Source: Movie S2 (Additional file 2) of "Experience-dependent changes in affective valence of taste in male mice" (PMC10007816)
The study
The authors test how mice respond to umami and bitter solutions after long exposure to them, and examine activity in taste-related brain regions with calcium imaging and Fos in situ hybridization.

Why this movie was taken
It is a representative recording from an adult male Sst-cre mouse not given prolonged taste exposure. Left: behavioural video of the mouse, head-fixed on a running disc wheel. Right: simultaneous miniscope view through a 0.6 mm GRIN lens over the right central amygdala. Cre-dependent AAV puts the calcium sensor GCaMP6f in somatostatin (Sst) neurons; brighter means higher calcium. In the experiment, 100 µL of bitter (quinine), sweet (sucrose) or umami (glutamate plus inosinate) solution, alternating with water, is given by oral gavage needle at 2-min intervals. The top-left label names the liquid; its colours reverse when the liquid is poured. Acquired at 20 frames per second, played at 2× speed. No scale bar or clock; how much of the session is shown is not stated.

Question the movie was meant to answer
Does calcium in Sst neurons change around delivery of each liquid, when, and in which cells?

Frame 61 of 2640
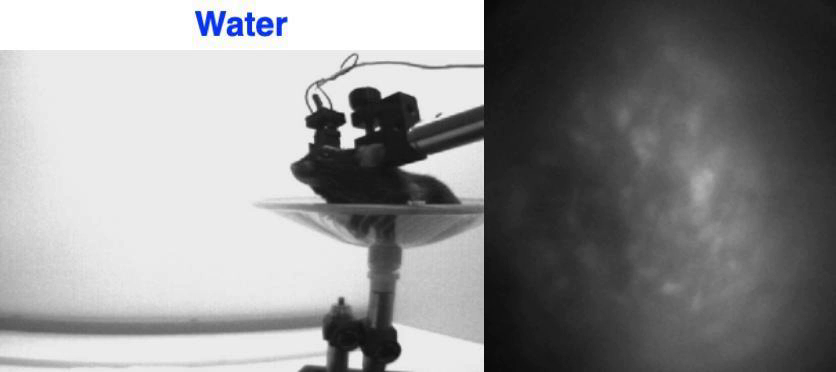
The central amygdala's Sst neurons are filmed here before liquid delivery, in an awake mouse. These cells are GABAergic, and other work shows that they exchange inhibition with neighbouring amygdala cells and send output to brainstem centres for feeding, autonomic and defensive behaviour. Taste normally reaches them from tongue receptor cells through cranial nerves, the solitary nucleus and the parabrachial nucleus, with further input from insular cortex that can carry learned value. Spikes open voltage-gated calcium channels, so calcium rises in the soma and GCaMP6f brightens within about a hundred milliseconds, then fades over several hundred or more.

The experiment asks whether bitter, sweet or umami engages particular Sst cells. Gavage also brings touch, swallowing and probably arousal, so water tests how much of any response is due to delivery itself.

The mouse now crouches on the disc with its head fixed and no needle at its mouth; the label reads water, apparently not yet poured. Several Sst neurons near the middle of the lens field stand out from a diffuse glow, which probably includes out-of-focus cells and neuropil. One frame cannot separate ongoing firing from high sensor expression or better focus, so this serves only as a provisional baseline.

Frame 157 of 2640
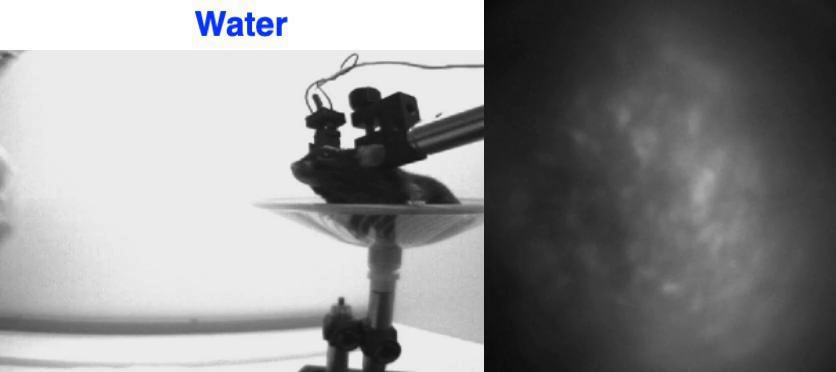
Single Sst neurons are already firing on their own while the mouse waits. A cell just below the large central bright spot brightens briefly, another far below it gains slightly, and then an upper-group cell on the side toward the dimmer part of the field rises by about an eighth. Each climbs quickly and fades over a second or more, as GCaMP6f does after a short run of spikes. They rise one after another rather than together, and the field does not shift, so brain motion does not explain them.

Most other bright cells, including the central spot, stay level. Their lasting brightness probably reflects strong sensor expression, good focus or tonic firing, which fluorescence cannot separate.

The mouse stays crouched and still, so overt movement does not drive these events. Spontaneous firing fits best. This sets the background that any water response must exceed.

At the very end something blurred, probably the experimenter's hand, comes into view ahead of the mouse, still far from the mouth. From here on, Sst activity could also reflect arousal or learned anticipation. No rise follows its appearance yet, but the cue has only just arrived.

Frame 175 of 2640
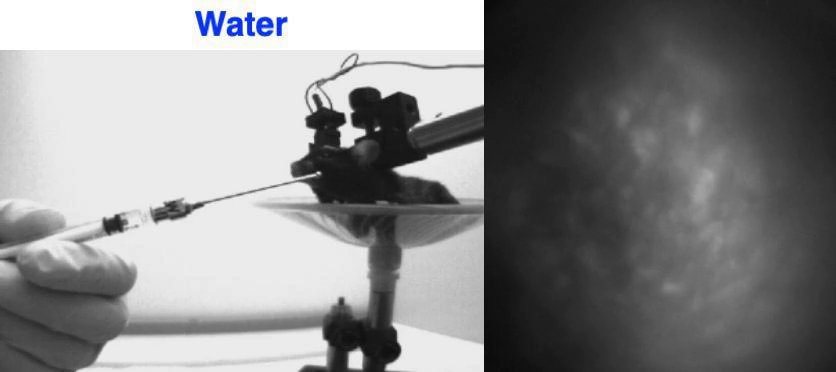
The Sst neurons show no clear calcium rise as the gavage needle arrives. The experimenter's hand brings the syringe in and the needle reaches the mouse's mouth within about a second or two of real time, yet the same cells stay brightest and the small overall brightness changes are within flicker. A strong, synchronous burst triggered by the sight of the needle should already have brightened GCaMP6f, so the approach alone evidently did not recruit the visible cells strongly. Weak or sparse firing could still be hidden in the background glow.

The mouse does respond: its trunk shifts and its back changes shape around the fixed head once the needle is at the muzzle, probably bracing against or adjusting to the contact. Trigeminal touch signals from the lips and mouth may now be reaching the brain, but the water label has not reversed. Any change from here until it does would reflect touch, movement or arousal rather than the liquid, and contact is still too recent to rule out a slower response.

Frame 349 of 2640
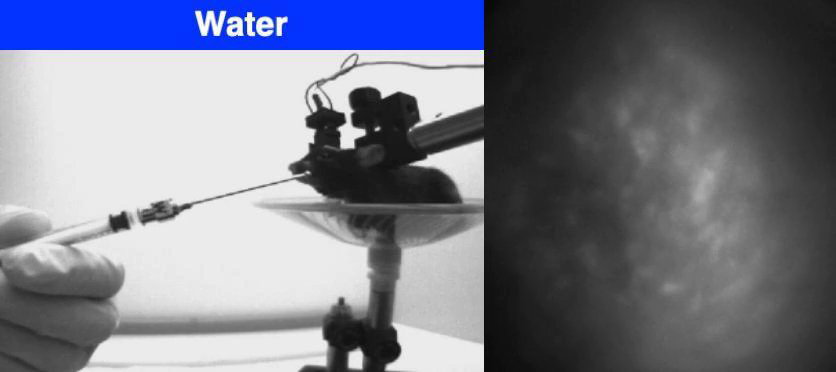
One Sst neuron just beyond the upper group, on its brighter side, fires a strong burst before any water is given. Its fluorescence rises by nearly half while the needle is at the mouth and the mouse first struggles, then fades before or around the label's reversal. Touch, restraint, movement or arousal could drive it, as could spontaneous firing, but water cannot.

Water then reaches the mouth over several seconds as the plunger advances. Late in the pour the same cell rises again, by about a sixth, together with a second spot lower in the field and a thin curved strand running between them. The strand may be a neurite, so these may be parts of one neuron or connected cells. The rise could reflect water, swallowing or continued struggling. The central spot and most upper cells stay level, though the diffuse glow lifts by about two percent.

The mouse arches, stretches its trunk and repositions its hind limbs from before the pour and through it, so needle contact and restraint probably cause part of this. Swallowing cannot be seen.

Water delivery thus recruits few of these cells, and its clearest late responder had already fired before the water. This is a provisional control for the tastants.

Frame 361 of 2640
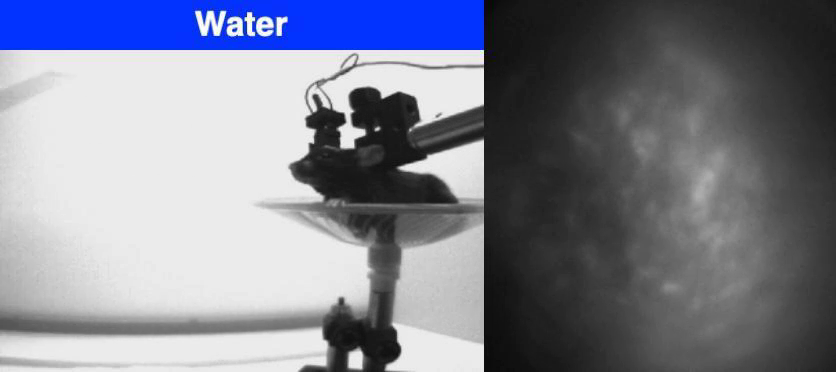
The visible Sst neurons show no clear calcium change as the needle leaves the mouth. Contact ends by mid-interval and the hand is gone moments later, yet the same central cells keep their brightness, with differences no larger than flicker. Had needle touch been holding their firing up, GCaMP6f should have started to dim once it stopped. That the signal stays level argues weakly against a strong touch-driven component, but the interval lasts only about a second at most, so a slow decline could be missed.

The mouse stays crouched, its back slightly lower and longer behind the fixed head, probably easing out of the bracing posture.

Touch from the needle has now ended, but water may remain in the mouth or be on its way down. Any later Sst response could therefore reflect swallowing, fluid or relief from handling. The label keeps its poured state after withdrawal, so it does not mark when contact ends.

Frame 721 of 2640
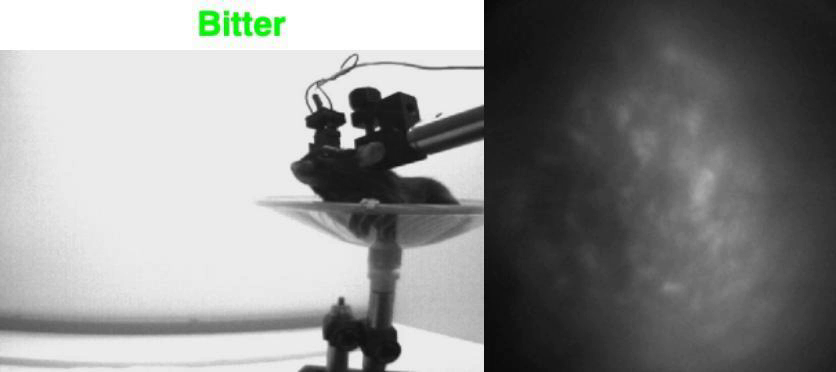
The Sst field glows slightly more strongly just after the needle leaves, by about four percent over the level before handling, then drifts back over the next stretch of undisturbed time. The gain is spread across the whole lens view rather than held in particular cells, so it could be weak activity in neuropil and out-of-focus Sst neurons, a slow blood-flow change or a small drift in illumination. Few sharp cells respond with it.

Much later the upper-group cell on the dimmer side, which fired before the hand first appeared, rises again by about an eighth, and a low spot flickers too. With no hand in view, that upper cell's event looks spontaneous. It comes after the mouse has settled.

The mouse rests at first, then raises its back and shifts its trunk and paws vigorously before lying low again. No strong shared rise accompanies that movement, so spontaneous movement probably drives most visible cells little.

A title card then opens a separate bitter clip, with quinine not yet poured. The cells form the same pattern at nearly the same overall brightness, so bitter can be compared with water in the same neurons. In other work, intra-oral quinine or sucrose leaves more Fos-positive neurons than water in the medial central amygdala [PMC13005817], so a taste response should follow the pour and exceed the water response.

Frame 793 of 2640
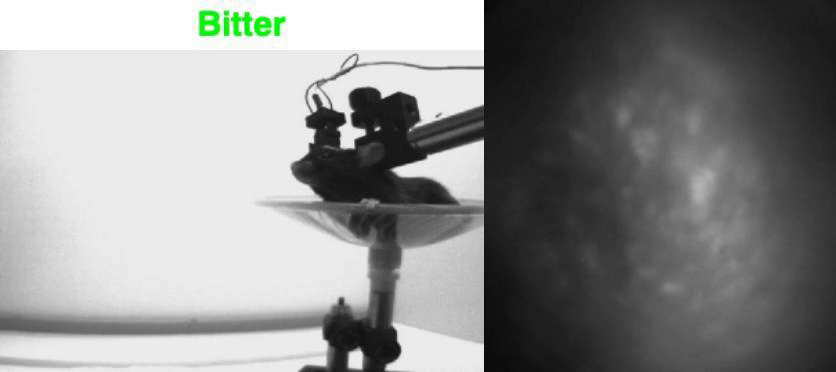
The upper-group Sst neuron on the dimmer side fires a strong burst before any quinine is given. Its fluorescence rises by nearly half, then fades over the next few seconds. That quick rise and slower fall is typical of GCaMP6f after a run of spikes. A thin process running down from the cell brightens with it, so calcium probably rises in a dendrite as well as the soma, and brain motion or a focus shift cannot explain the event.

A few other cells add weaker, separately timed rises: one on the bright side of the upper group at first, then spots in the lower right part of the field, each by about a tenth or less. The central spot also flickers slightly. The field is therefore active at rest, one cell at a time.

With no needle in view and the mouse almost still, this activity is probably spontaneous, driven by local circuit or internal state, although an unseen cue is possible. The same upper cell also fired while the mouse waited before the water hand appeared and again when no hand was coming, which fits a cell that tends to fire during rest. A bitter response must now exceed this background and follow the pour.

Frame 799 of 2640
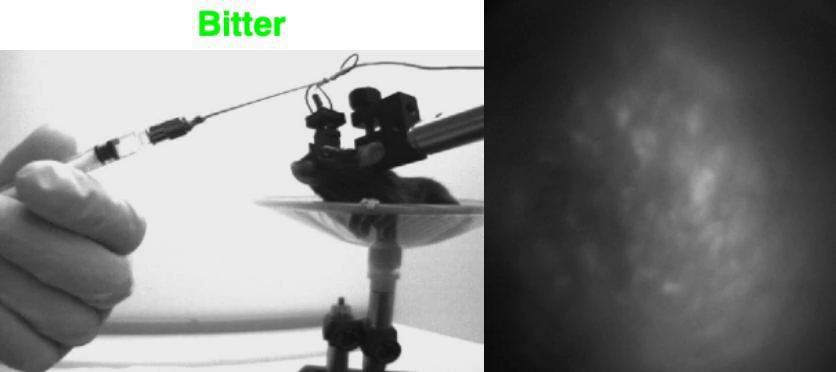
The Sst neurons show no clear calcium rise as the bitter syringe comes into view. The same cells keep their pattern, and the slight softening of the central bright spot is no larger than flicker. The approach takes well under a second, so a strong, immediate burst might already show in GCaMP6f, but a slower response would not.

The mouse holds its crouch without visible bracing. The needle is still above and in front of its muzzle, near the head mount, and the label has not reversed, so neither mouth contact nor quinine can be acting yet. The mouse could now see or smell the approach, and after the earlier gavage it may have learned what follows.

The hand's arrival so soon after the upper cell's burst makes an off-camera cue, such as sound or movement, somewhat more plausible, though spontaneous firing still fits. Any rise before the pour would point to anticipation or arousal, not bitter taste.

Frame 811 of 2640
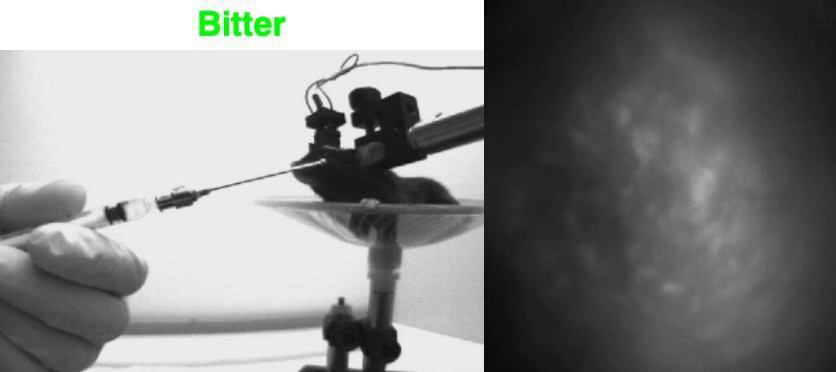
The visible Sst neurons show no clear calcium rise as the needle comes down to the mouse's face. The bright central group keeps its pattern, and the upper cell that burst earlier does not fire again. The needle's first closeness, and any touch it brings, therefore evoke no strong shared burst, much as in the water trial. The interval is probably under a second, so a response that builds slowly could still be missed.

The mouse holds its crouch throughout and does not yet brace, even though it has been through one gavage. So the sight, smell or sound of the approaching needle is not enough to move it here, and any struggle that follows would more likely be driven by touch.

The needle crosses the side of the snout in this view, so entry into the mouth cannot be confirmed. The plunger has not visibly advanced and the label has not reversed, so quinine is probably not yet acting.

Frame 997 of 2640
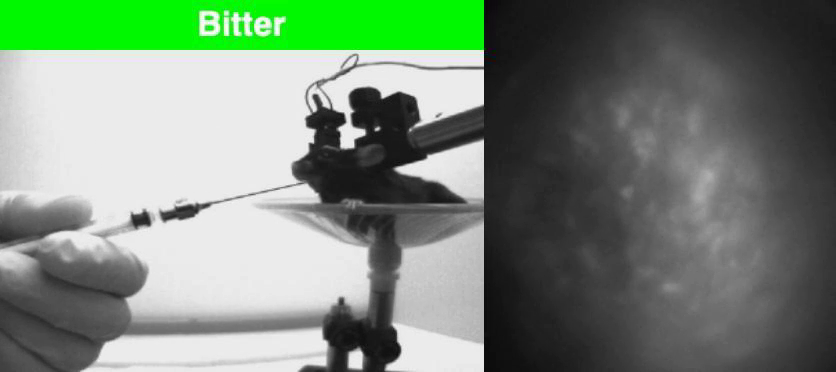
Several Sst neurons begin firing within about a second of the quinine pour and keep firing through it. A cell in the middle of the upper group rises by about half, the small cell on the dimmer side of the large central spot by about two fifths, and smaller gains appear in a cell below the central spot and one near the dimmer edge. They start almost together, just after the label reverses, and the stronger ones stay well above baseline with repeated peaks. None of these four responded to water, and the field does not shift, so this is a shared response of a subset, not motion or focus.

Before the pour the lower part of the central spot fired alone as the mouse pushed against the needle. It then falls below its earlier level while the others rise, so this spot holds at least one cell outside the bitter group. Local inhibition is possible but not shown.

The mouse arches around the start of the pour, then moves less while the cells stay high, so struggling explains the sustained activity poorly. Bitter input, perhaps relayed through the parabrachial nucleus, fits best, with aversive arousal or swallowing as alternatives. The diffuse glow also lifts by about five percent. One trial still cannot prove selectivity.

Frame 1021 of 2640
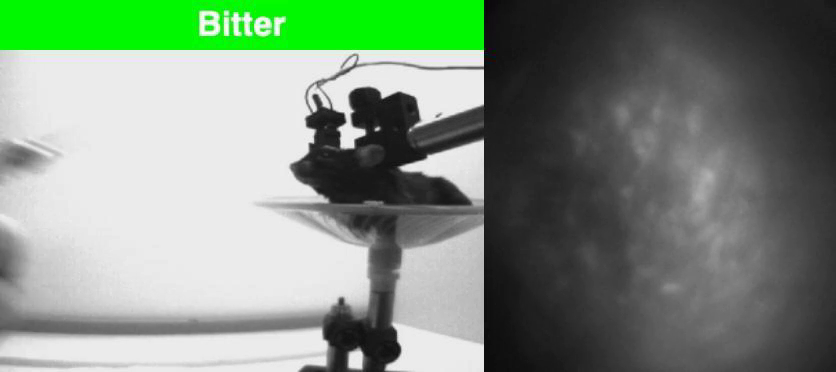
The Sst neurons recruited by quinine stay active as the needle leaves the mouth. The cell in the middle of the upper group is still about a quarter above its level before the pour and its signal is climbing again by the end. The small cell on the dimmer side of the central spot has dimmed from its peak but has not returned to baseline. Their firing therefore fluctuates rather than stopping, and loss of needle contact causes no abrupt, broad drop.

That persistence separates this trial from water, when no comparable set of cells was raised at withdrawal. The signal is not held up by touch alone, so quinine remaining in the mouth, swallowing or lasting aversive arousal are better candidates.

The mouse stretches its trunk and repositions its hindquarters while the needle is still in place, then settles into a crouch around withdrawal. It made similar movements during water, so the posture probably reflects handling more than bitterness.

Quinine probably still coats the mouth or is being swallowed, so taste input may outlast contact. The coming seconds can show how long the response lasts without the needle.

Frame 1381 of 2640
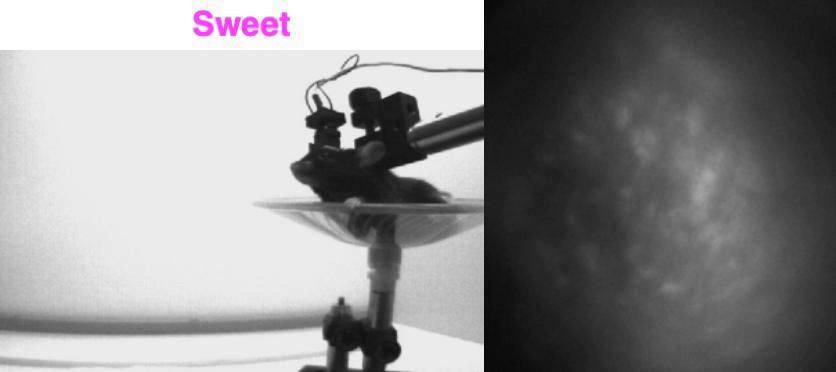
The quinine response outlasts delivery and peaks after the needle has gone. Several seconds after withdrawal many Sst neurons burst together. The small cell on the dimmer side of the central spot roughly doubles its brightness over its level before quinine, and its thin processes light up. The two upper-group cells on the dimmer side and in the middle, the cell below the central spot and several weaker ones rise with it. The upper end of the central spot follows a moment later by about a quarter, so this spot contains cells with different behaviour.

The mouse struggles before this burst but is nearly still during it, and it rounds its back only afterwards. Movement at that moment is therefore an unlikely cause, though its aftermath could contribute. Lingering quinine, swallowing or aversive arousal remain possible.

Most cells then fade, but the small cell bursts again twice and falls back only toward the end of the clip. Such prolonged, repeated firing in the same neurons was not seen after water, so it is the strongest evidence so far for a bitter-related response, although liquid order and a single trial limit it.

A title card then opens the sweet clip, with sucrose not yet poured. The small cell is hardly distinguishable and the glow is a few percent lower, giving sucrose a quieter baseline.

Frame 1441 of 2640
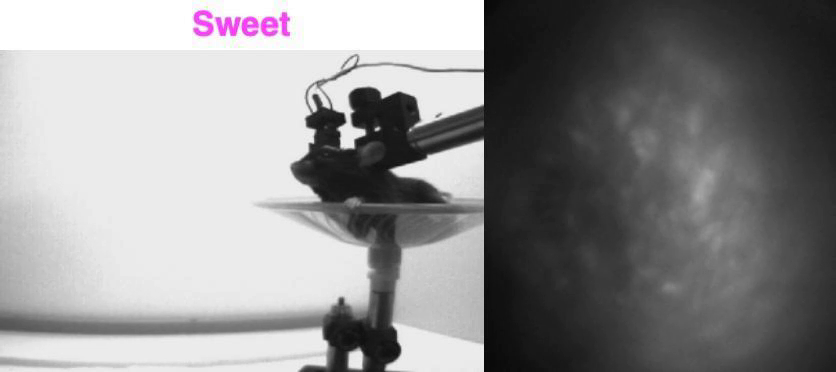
The large central bright spot, one Sst neuron or several overlapping ones, shows a brief calcium transient while the mouse waits, before any sucrose is given. It brightens between neighbouring sampled moments partway through, then fades over the next second or so towards its starting level. That quick rise and slower fall suggests a short run of spikes.

The glow around the spot and towards the upper part of the field also lifts briefly, so neuropil or out-of-focus Sst cells may have been active too. A brightness or focus fluctuation could add to this, but the spot gains more than the distinct cells in the upper group, which change little.

The mouse keeps its crouch, with no needle in view and the label not reversed, so taste, touch and overt movement are unlikely causes. Spontaneous firing fits best, though an off-camera cue is possible. Since the central spot can fire unprompted, a single rise there after sucrose would be weak evidence for a sweet response.

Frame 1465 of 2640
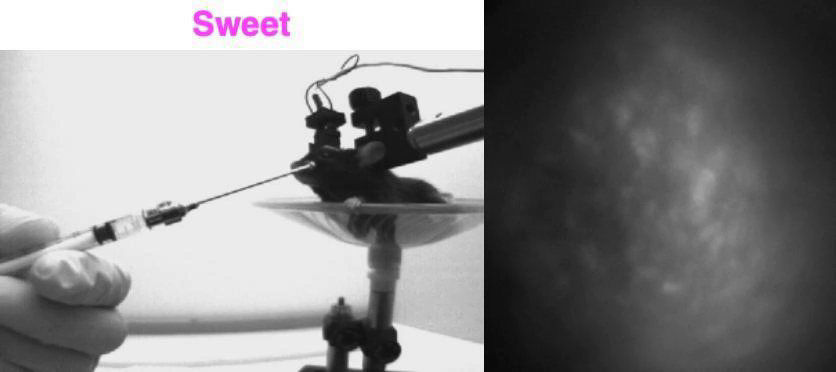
The visible Sst neurons show no clear calcium rise as the sucrose syringe arrives and its needle comes down to the mouse's muzzle. The central spot stays near its level after the earlier transient, and the upper group keeps its pattern. As with water and bitter, the approach evokes no strong shared burst, though contact is too recent to exclude a slower response.

The mouse holds still throughout the approach and does not yet brace as the needle reaches its face. It was equally still as the needle came down before quinine, so it does not visibly anticipate the gavage even after two earlier ones.

The hand appears soon after the central spot's transient, just as it followed the upper cell's burst before quinine. An unseen cue is possible, but different cells fired and isolated bursts also occur when no hand is coming, so coincidence fits at least as well. The plunger has not visibly advanced and the label has not reversed, so sucrose is probably not yet acting.

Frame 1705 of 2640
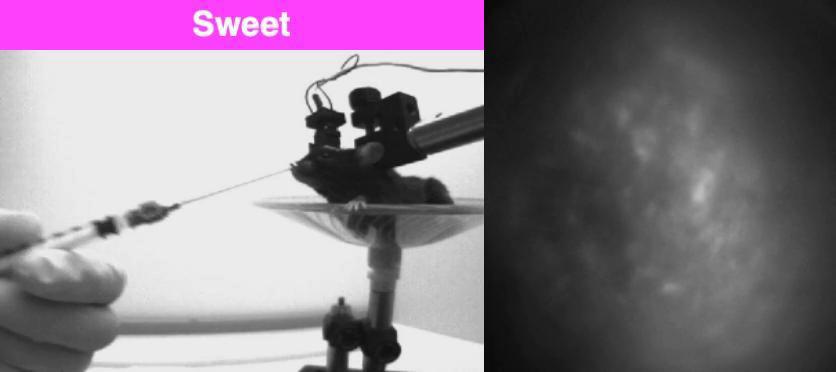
A second set of Sst neurons becomes active partway through the sucrose pour. The lower part of the central bright spot starts to fire a second or more after the label reverses, then peaks repeatedly, about a quarter above its earlier level. An elongated patch at the upper edge of the field lifts by about a fifth, and a small spot at the lower tip of the upper group bursts once, by about a quarter, near the end. They rise at different speeds while their neighbours stay level, so a uniform light or focus change is unlikely. All still lie above baseline or are fading as the needle starts to withdraw.

None of the main quinine-responsive cells joins them. Different neurons are thus engaged in the two trials, but the central spot also fired unprompted before sucrose, with a weak lift in the same patch, so taste input is not the only explanation. Swallowing and arousal fit too.

Before the pour a single cell near the brighter edge fired a brief burst while the needle was already in place, which shows that isolated events continue under handling.

The mouse struggles from soon after contact, before the label reverses, and keeps moving through the pour. The cells rise only after the pour has begun, so movement alone explains them poorly.

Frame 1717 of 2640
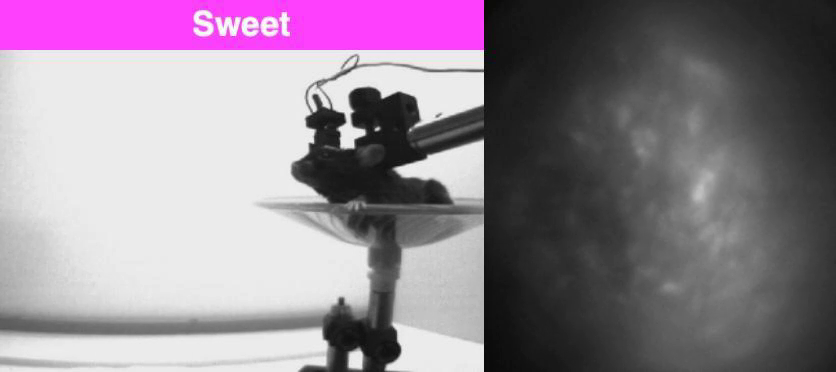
The central bright spot keeps its raised calcium as the needle leaves the mouth after sucrose, and the elongated patch at the upper edge of the field rises again. The patch had faded just before the needle pulled free and brightens over this interval, faster than flicker, so it looks like a new burst. It may come from an out-of-focus cell or a bundle of processes. Withdrawal takes a second at most, and calcium bound to GCaMP6f from the earlier bursts might still be fading in the central spot, so its persistence could mean either continued firing or slow decay.

Loss of contact brings no abrupt drop in the cells, as after water and quinine, so touch is not what holds the signal up from moment to moment. The patch's rise could mark release, swallowing or chance.

The mouse stays in the same low crouch throughout, so movement at this moment is an unlikely reason for either signal. Sucrose probably still coats the mouth or is being swallowed. After quinine, several cells burst several seconds after withdrawal, so the next seconds will show whether that timing repeats and whether it involves the same cells.

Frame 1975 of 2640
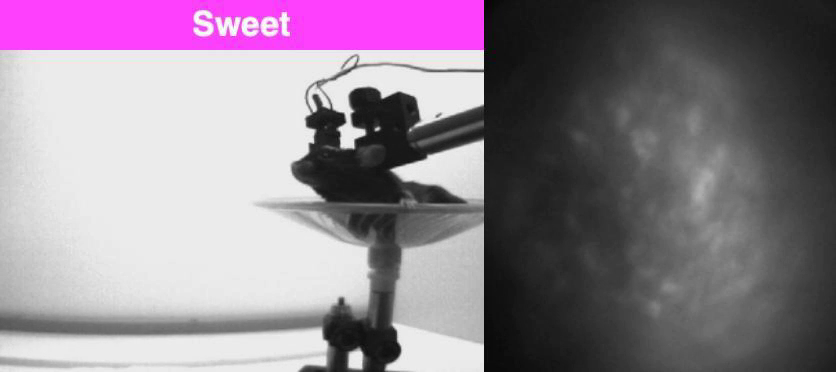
Sst neurons burst together within seconds of needle withdrawal after sucrose. A cell just beyond the upper group on its brighter side fires first and alone, by more than a third, as the mouse begins to move again. About a second later the upper-edge patch rises by nearly half, the bright-side cell of the upper group by almost a third, and the small spot at the group's lower tip and a spot low at the field's edge by about a fifth each. They climb quickly and fade over the next seconds, as after runs of spikes.

Apart from weak changes, these are not the cells that answered quinine. The patch, the small spot and the central spot were already active late in the pour, so this looks like a continuing, differently composed response, rather than one after-effect shared by every gavage. Water gave no such group event.

The mouse stretches its trunk and resets a paw as the burst begins, so movement or swallowing could contribute. It then lies still, yet the lower part of the central spot keeps firing in repeated bursts, up to about a fifth above baseline, nearly to the end of the clip. Activity there therefore outlasts both delivery and movement. A last isolated cell fires near the end. Sucrose, its after-effects or internal state could sustain this; one trial cannot say.

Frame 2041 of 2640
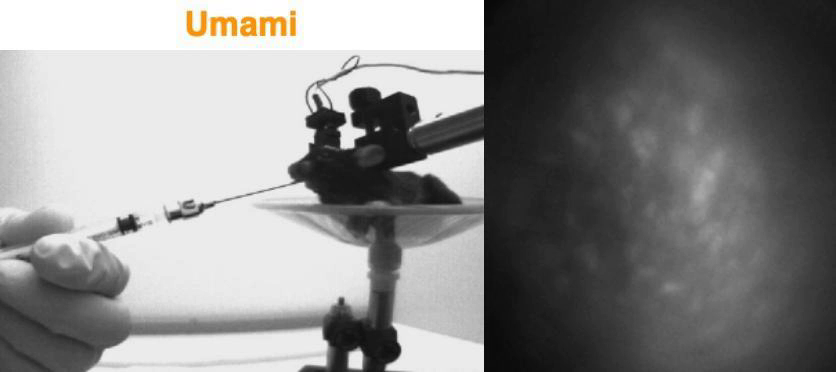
The umami clip opens with the needle already at the mouse's mouth and no clear calcium rise in the Sst neurons. A title card separates it from the sweet clip, so the approach and any response to it are not shown. The central spot and upper group form the same pattern, so the same cells can be compared across all four liquids. The glow is slightly lower than in the water and bitter baselines but not lower than at the start of the sweet clip, so simple progressive bleaching is not an adequate explanation; focus, illumination or calcium level could differ between clips.

The mouse's rump is high and rounded with the needle in place, a posture it also took under needle contact in the other trials. This points to bracing against handling, and it again comes without a strong shared Sst burst.

The label has not reversed, so umami is probably not yet acting. In other work, glutamate and inosinate act on the taste receptor T1R1/T1R3, where they show strong synergism [PMC4515277]. Quinine and sucrose engaged largely different cells, so the informative question is which set, if either, joins in with umami.

